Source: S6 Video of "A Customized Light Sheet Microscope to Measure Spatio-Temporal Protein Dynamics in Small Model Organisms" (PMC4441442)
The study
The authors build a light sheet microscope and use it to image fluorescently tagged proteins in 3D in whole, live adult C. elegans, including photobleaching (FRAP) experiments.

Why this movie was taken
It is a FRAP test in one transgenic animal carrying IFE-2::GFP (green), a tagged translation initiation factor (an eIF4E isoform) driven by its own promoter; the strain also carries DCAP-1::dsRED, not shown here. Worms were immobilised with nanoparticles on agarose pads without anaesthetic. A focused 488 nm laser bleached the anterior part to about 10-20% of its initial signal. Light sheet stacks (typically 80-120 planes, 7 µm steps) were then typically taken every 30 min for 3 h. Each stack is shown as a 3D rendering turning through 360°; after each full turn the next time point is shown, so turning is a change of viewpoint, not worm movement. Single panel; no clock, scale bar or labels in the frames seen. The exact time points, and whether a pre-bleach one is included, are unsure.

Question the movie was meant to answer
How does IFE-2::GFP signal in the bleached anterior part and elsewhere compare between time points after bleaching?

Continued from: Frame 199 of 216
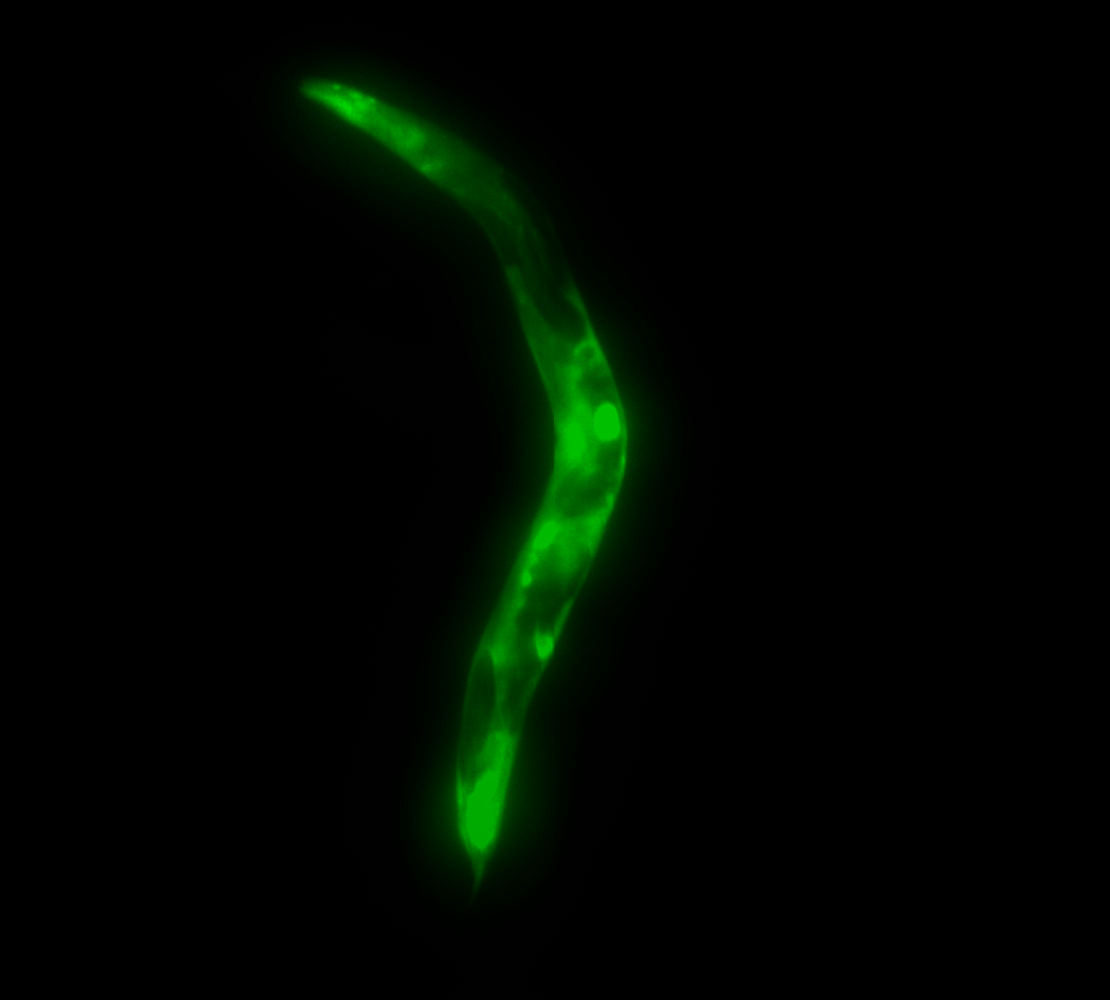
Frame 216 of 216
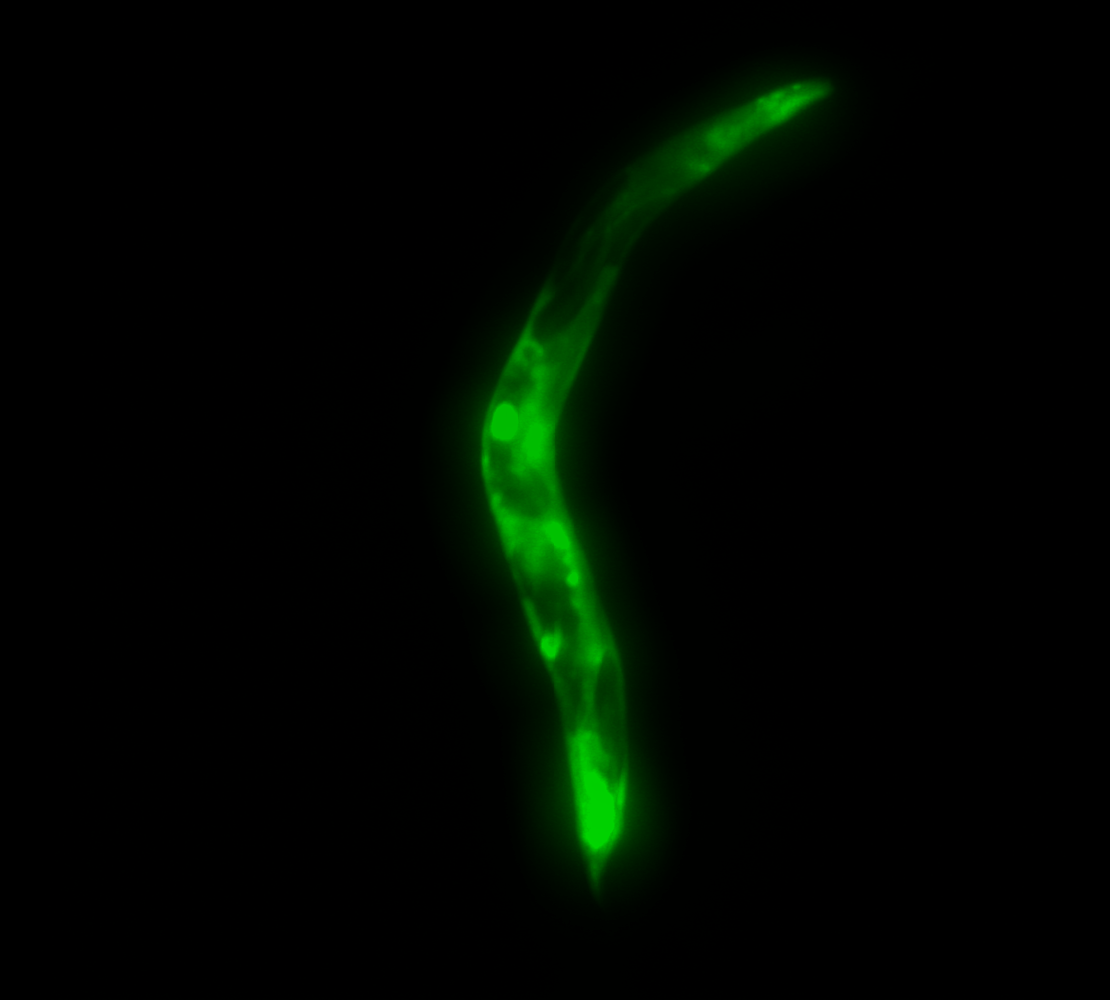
The animal's IFE-2::GFP distribution did not visibly change. This half-turn probably completes the sixth stack, so no further recovery time has passed. The rounded trunk body stays saturated, smooth and distinct from both faces, and the blunt end of the shorter strand stays compact. The rearrangement therefore reflects real structures in this stack, not a chance of viewpoint. The rounded body's smooth oval outline and size fit an embryo, though a large cell or gut fold is possible.

The stretch behind the head remains much dimmer than the trunk, yet relative to the trunk's front it has risen about twofold since the first stack, from roughly 18% to 36% of its brightness, whichever way the body is turned. Anterior recovery is therefore real but incomplete up to about 2.5 h. The head has risen about 1.4-fold, so it was probably bleached as well, although its last increase came together with a general brightening. The gain is largest toward the head and the trunk's border has not moved, so new IFE-2::GFP made in the anterior probably contributes more than inflow from the trunk. Without a pre-bleach stack, the fraction recovered cannot be given.

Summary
IFE-2 is a cap-binding eIF4E isoform that helps bring mRNAs to ribosomes. Bleaching destroys only the fluorophore, so signal returns as new IFE-2::GFP is made and matures, or as unbleached protein arrives. Cell membranes should limit arrival to within cells, except in syncytia such as the hypodermis.

The 36-frame turn gives six stacks, starting at frames 1, 37, 73, 109, 145 and 181. At 30-min spacing, these span about 2.5 h; the spacing is inferred. In the first stack, the stretch behind the head was nearly dark, the head moderate and the trunk and tail bright. The stretch then brightened at every stack change except the fifth stack, to about 2.2 times its first level, while the trunk varied by only about 10%. The tail-end saturated area grew in the second stack, shrank through the fifth and widened again in the sixth, so it shows no steady trend. The worm lengthened slightly early on. A rounded body in the front trunk brightened from the fourth stack and saturated in the sixth, when nearby tissue also rearranged. The remaining changes came from the turning viewpoint.

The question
Largely answered: the anterior recovers partially. Relative to the front of the trunk, the stretch behind the head rose from about 0.18 to 0.23, 0.29, 0.30, 0.33 and 0.36 over the six stacks, and it about doubled from every viewing angle (compare frames 1 and 181, or 19 and 199). The dark pocket beside it did not brighten, so added haze is not the cause. The head rose about 1.2-fold by the second stack, held, and reached 1.4-fold in the sixth. The gain was largest toward the head and the trunk's border did not move, which favours local synthesis over inflow from the trunk. FRAP has been used in this way to compare GFP production in *C. elegans* uterine cells (PMC10074172). The lowest anterior signal is in the first stack, so it was probably taken after bleaching. Without a pre-bleach stack the recovered fraction is unknown, native expression may also differ along the body, and these ratios assume that display brightness is proportional to signal. Saturation hides posterior changes. A true rate needs the raw stacks.

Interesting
First, the rounded trunk body brightened in place over the last three stacks (frames 109, 145 and 181), even in the fifth, when the trunk dimmed. Its oval is about 4-5% of body length by 3%, the size of an embryo, so it is perhaps an embryo switching on zygotic IFE-2::GFP. Confidence is moderate for accumulation and low for identity. Transmitted light or a nuclear marker, with embryos imaged in utero and after dissection, would test this.

Second, the small ring at the trunk's front and the blunt strand end further back lie on the same side, with the rounded body between, and DCAP-1 foci cluster at both in the companion recording. They may be the two spermathecae flanking the uterus. Confidence is low to moderate. A spermathecal marker with finer optical sections would decide.

Third, the tail-end tissue is the brightest and ends at an abrupt front edge, perhaps because the rearmost intestinal cells express more IFE-2. I am confident of the pattern, but less so of its cause. An intestinal membrane marker in unbleached worms, plus endogenously tagged IFE-2, would separate regulation from transgene bias.

